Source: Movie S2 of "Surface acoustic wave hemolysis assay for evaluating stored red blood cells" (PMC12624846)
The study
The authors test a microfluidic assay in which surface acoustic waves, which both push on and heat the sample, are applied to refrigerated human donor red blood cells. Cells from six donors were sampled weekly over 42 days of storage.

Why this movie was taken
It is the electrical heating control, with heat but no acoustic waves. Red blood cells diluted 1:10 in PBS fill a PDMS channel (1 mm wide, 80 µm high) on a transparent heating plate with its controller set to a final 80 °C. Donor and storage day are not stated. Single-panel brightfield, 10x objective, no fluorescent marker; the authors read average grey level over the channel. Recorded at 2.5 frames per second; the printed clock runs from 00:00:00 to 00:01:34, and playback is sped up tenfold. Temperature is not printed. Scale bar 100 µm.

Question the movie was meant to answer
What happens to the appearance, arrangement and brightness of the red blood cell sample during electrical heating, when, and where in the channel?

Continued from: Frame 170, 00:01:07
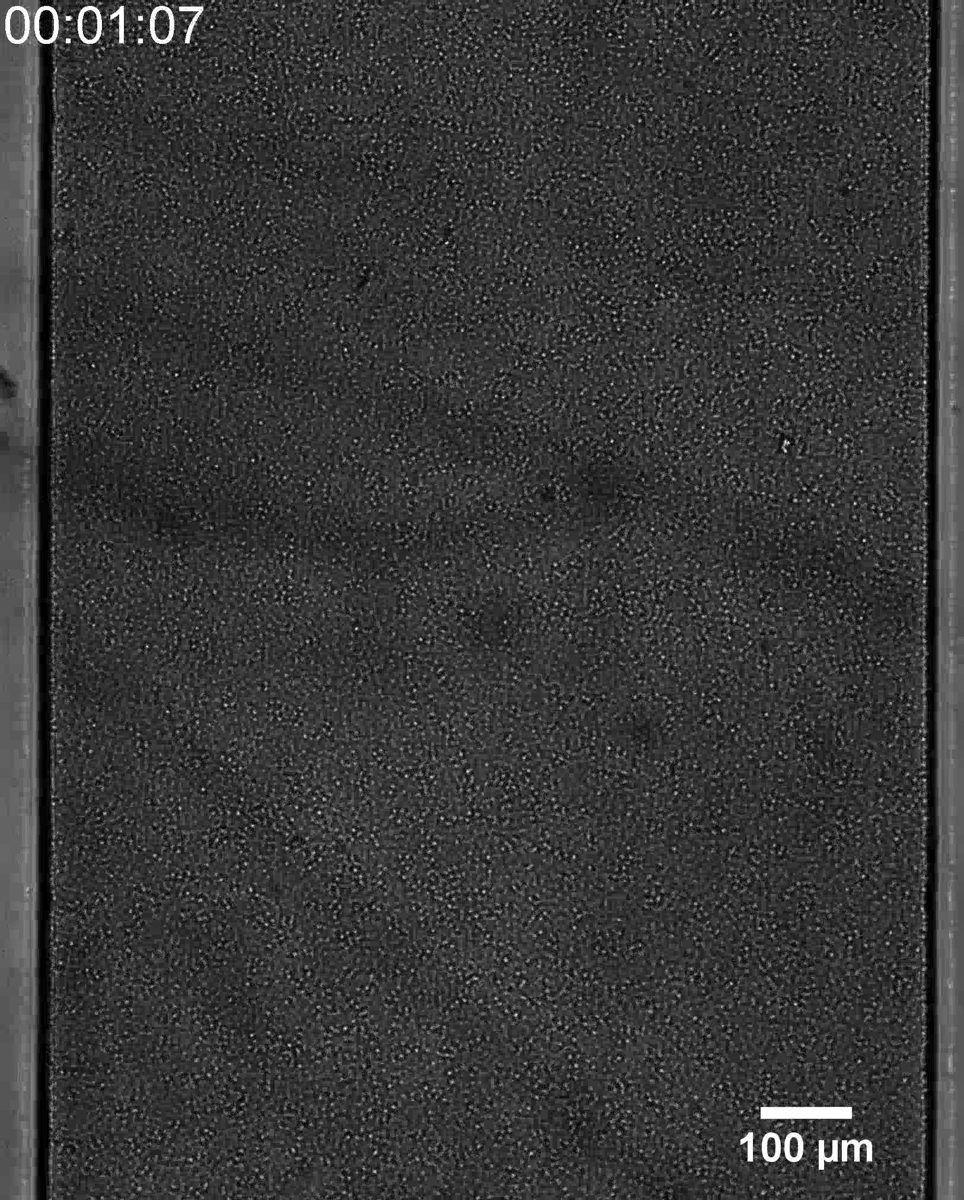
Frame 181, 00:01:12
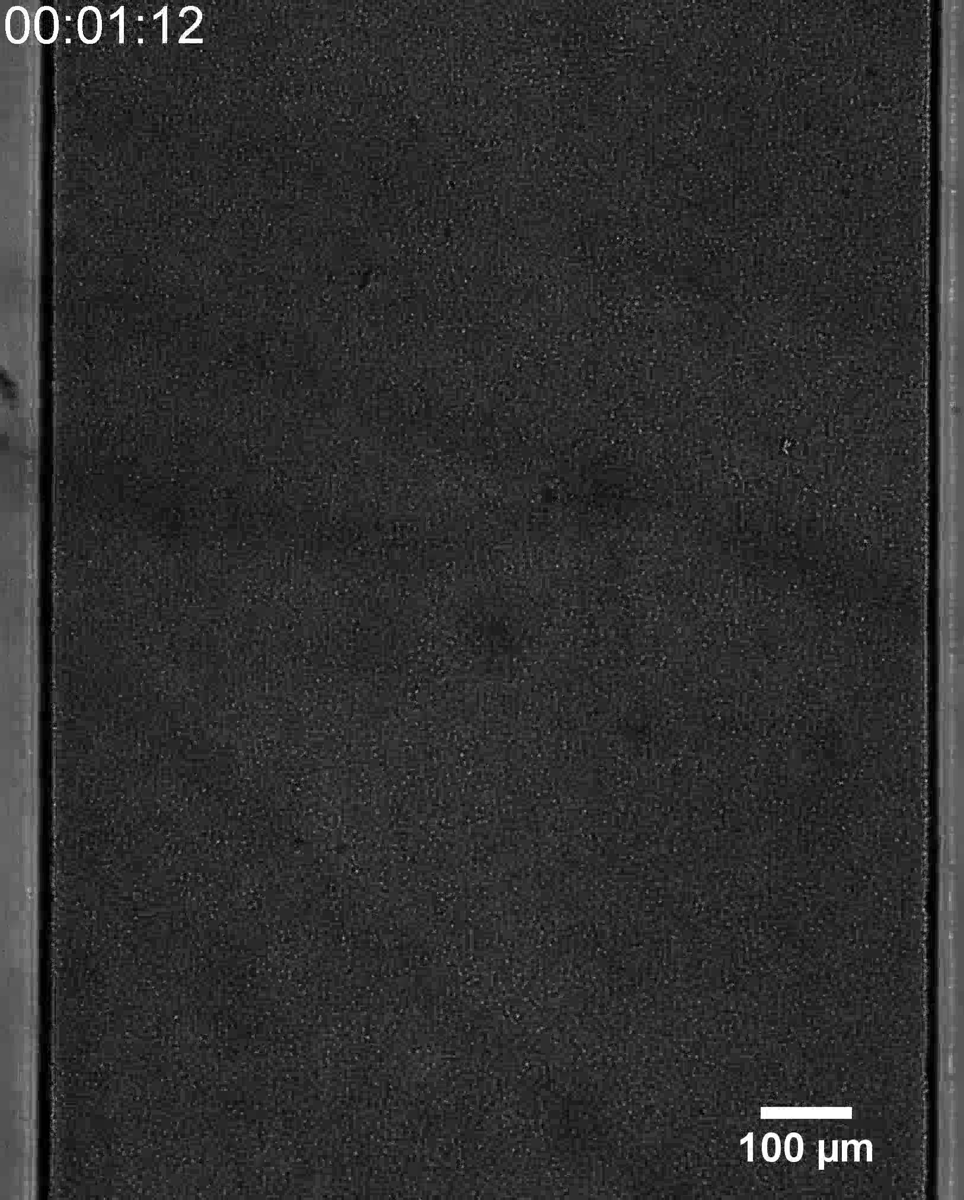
Almost all the remaining red cells lose their contrast, most likely by lysis, while the sample around them turns darker. At 67–69 s the survivors stand in shrinking islands between flat grey gaps. They keep fading one at a time, each over a few seconds, and by 72 s about 95% of the cells seen at 61 s have dropped below 40% of their earlier contrast. What remains is a nearly flat texture with faint, isolated points. The cells do not scatter or drift away; they fade where they stand, so they are emptying or optically matching their surroundings rather than being swept out.

The channel darkens by about 18% over the same seconds while the PDMS stays steady. Lysis alone should reduce scattering and let more light through. The background darkens by nearly the same amount where cells have vanished and where they persist, so the cause is probably spread through the liquid: leaked haemoglobin and other cell protein beginning to denature into fine light-scattering aggregates, or oxidised haem absorbing more light. That assignment is inference.

Focus drift may contribute to changes in individual specks, but the walls stay sharp and it would not remove cells singly. No coarse clumps are visible.

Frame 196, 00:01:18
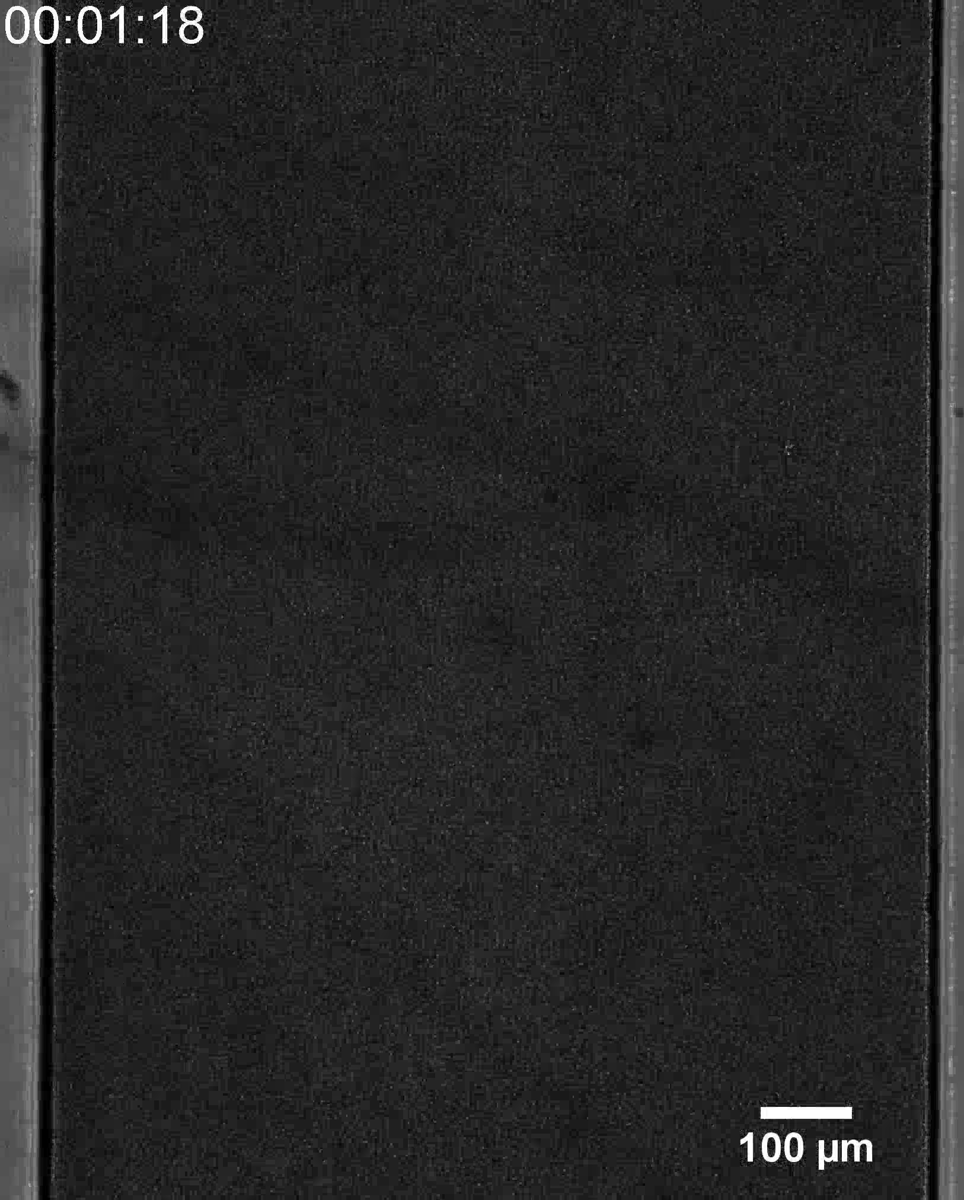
The red cells lose the last of their individual optical signature, and the material they leave becomes still darker and more uniform. The few faint dots left at 72 s are mostly gone by 75–76 s, at nearly the same time throughout the channel, leaving an almost featureless texture by 78 s. The channel darkens by another fifth, a little more slowly after 75 s, while the PDMS does not change, so lamp change cannot account for it.

Darkening that continues after the cells have faded fits a second process following lysis. Most likely, released haemoglobin and other proteins are denaturing and aggregating into many small scatterers; in solution, haemoglobin is known to denature and precipitate at roughly 60–70 °C. Heat oxidation could add to it: heated oxyhaemoglobin shows a broad rise in near-infrared absorption, consistent with methaemoglobin-like forms (PMC13559164), though absorption at this movie's wavelengths was not measured. Some protein may also be coagulating inside cell remnants.

Specks and the broad shadows lose contrast while the walls stay sharp, as expected if the sample is growing turbid, although focus drift could soften the specks. No clumps appear, so any aggregates remain below what this view resolves.

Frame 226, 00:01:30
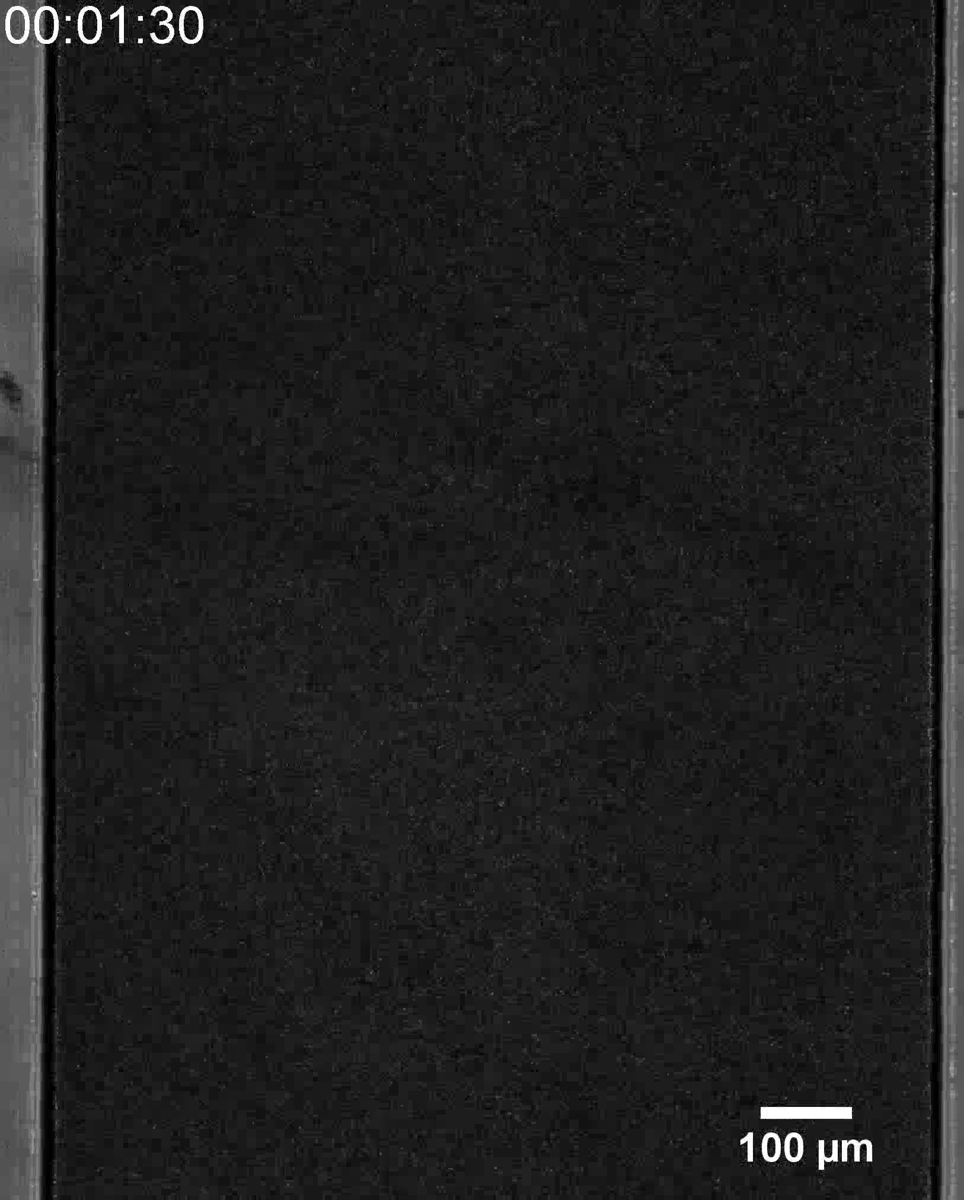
The heated red cell material keeps growing more opaque, at a slowing pace but without levelling off. The channel loses about another 22% of its brightness from 78 to 90 s, including about 7% after 86 s, while the PDMS stays steady, so the sample itself is blocking more light. The fine grain fades until about 84–86 s, and then sparse, faint bright points become somewhat more numerous toward 90 s. These could be small protein aggregates, fragments or remnants of cells; image compression hides detail at this low contrast and could create some of them.

Progressive denaturation of haemoglobin and other released protein fits best: unfolding protein would aggregate into scatterers, while oxidised haem would change absorption. Brightness alone cannot separate the two, or show how much protein remains inside cell remnants. With the cells' own contrast gone, membranes have probably failed widely, but the haemoglobin has not produced a clear, transparent lysate.

A speck near mid-channel sharpens at 80–82 s and then fades, so focus drift contributes to how specks look and they are weak evidence for turbidity; the steady loss of light is stronger. No coarse clumps form.

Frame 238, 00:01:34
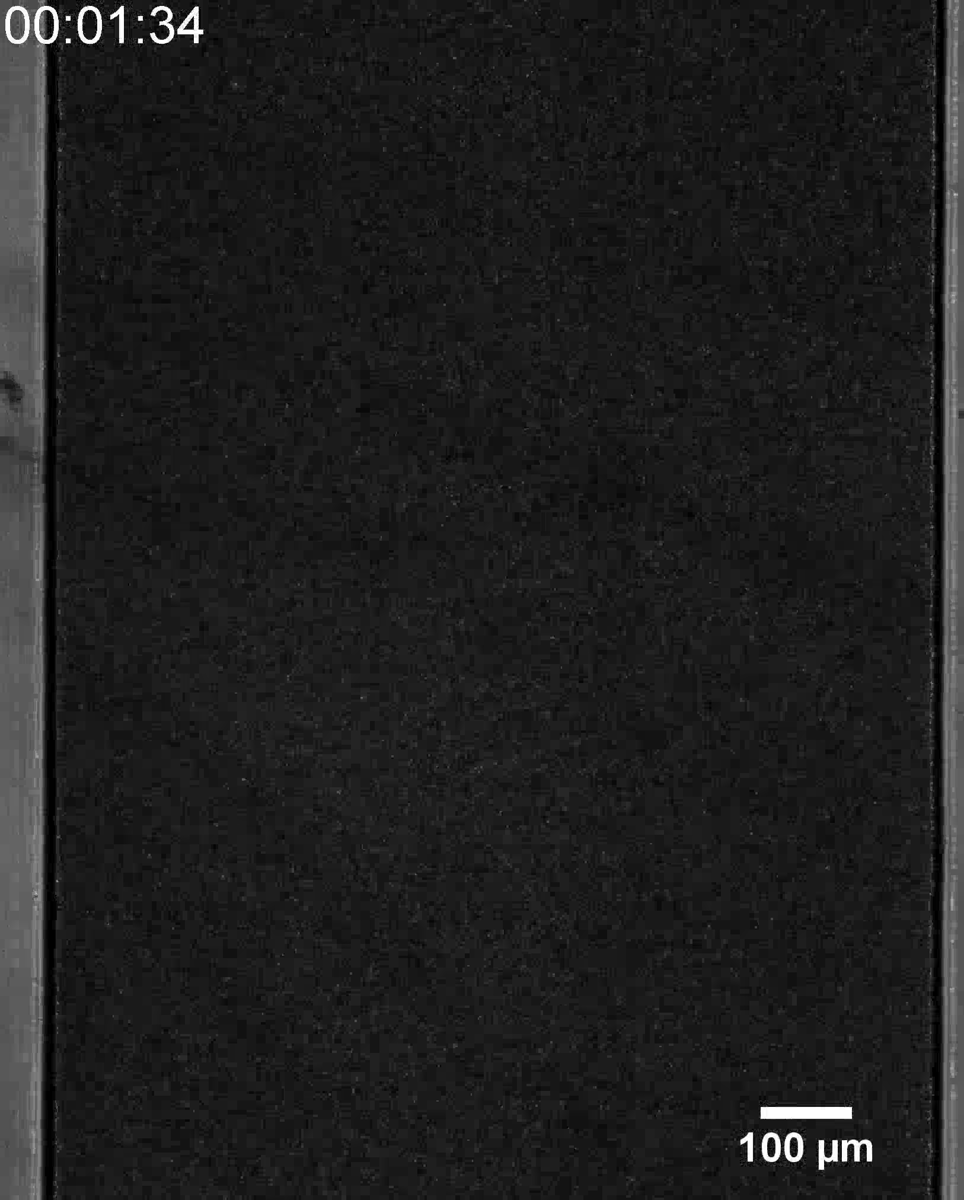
The red cell material ends as a dark, almost featureless sample that is still darkening slightly. From 90 to 94 s the channel loses about another 4% of its light, evenly from wall to wall, and finishes at about half its starting brightness while the PDMS is unchanged. The sparse, faint bright points are too close to compression noise to be read as surviving cells moving or breaking up. The slowing could mean that most of the protein that will denature has done so, or that so little light now gets through that further change barely registers; the images cannot separate these.

Heat alone therefore took these cells through two stages: brightening to a peak at about 61–62 s with loss of cells one by one, mostly from 64 to 72 s, then darkening that outlasted the cells and slowed without stopping. Lysis followed by protein aggregation explains that order best. It remains inference at the molecular level: without temperature, a haem spectrum or a free-haemoglobin measurement, this movie cannot say how much haemoglobin left the cells or what form it finally took. No coarse clumps or clear lysate formed.

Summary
Red blood cells are haemoglobin-packed bags whose spectrin-actin skeleton holds the membrane in shape. In other work the spectrin network was chaotic, and almost no discs remained, at 49–50 °C (PMC6526551); haemoglobin denatures at higher temperatures. Here, a dense suspension filled the channel from wall to wall at the start.

Until about 50 s, the cells mainly changed how they bent light. Their bright points faded and returned in a diagonal sweep from the scale-bar corner (about 16–28 s), became evenly spaced dots by 36 s, and broke into uneven grain by 48 s. Rounding and budding could contribute, but focus drifted as the device warmed, so neither is shown.

From about 51 s the channel brightened, peaking at 61–62 s some 22% above its start, as the cells became crisp, separate dots. Then cells vanished one by one beside intact neighbours, half of them by 68 s and about 95% by 72 s, which most likely is lysis. Darkening overlapped with this loss, outlasted it, and slowed without stopping, ending at about half the starting brightness. Protein aggregation, with haemoglobin oxidation as a possible addition, probably explains it. The authors' movie legend likewise describes lysis followed by protein aggregation.

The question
The movie answers most of this. Appearance: the grain fades and returns early, becomes uneven by 48 s, sharpens into single-cell dots by 61 s, and is nearly gone by 78 s. Brightness: within about 5% of the start until 36 s, a dip of about 6% below it at 42 s, a peak at 61–62 s, then a fall to half by 94 s; the PDMS does not follow, so the sample itself changes. Arrangement: cells stay spread out and fade in place. Flat gaps a few cells across open between survivors from 64 s and merge, with no coarse clumps, though small aggregates would be missed. Where: the final loss is scattered through the whole channel within seconds, with at most about a second's lead near the wall opposite the scale bar and no front. Without printed temperature or a free-haemoglobin measurement, the lysis temperature and the amount released cannot be given.

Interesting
First, the brightness peak comes before most cells disappear. A related whole-blood assay takes the last grey-level peak as the point by which most red cells have lysed, near 71 °C in healthy donors (PMC12728720). Here the cells are at their sharpest at the peak, and the median cell fades about 6 s later. Perhaps darkening by protein begins before lysis is complete and sets the peak early, or cells leak before they lose contrast. I am confident of the order, less so of the cause. Tracking single cells alongside temperature and free haemoglobin would test it.

Second, the sample darkens while cells vanish, and darkens equally where they have gone and where they remain, whereas simple lysis should reduce scattering. Aggregated protein or oxidised haem in the liquid could do this; confidence is moderate. Imaging at several wavelengths, with heated cell-free haemoglobin and emptied ghosts as controls, would separate absorption from scattering.

Third, the early fade crosses the channel smoothly over about 5 s, but the final loss strikes cells singly and almost everywhere at once. The first looks like a tilted, drifting focal plane, the second like cells differing in their heat tolerance. Confidence is moderate to high that they have different causes. Repeated z-stacks with beads fixed to the channel floor, and sorting cells by storage damage before heating, would test both.

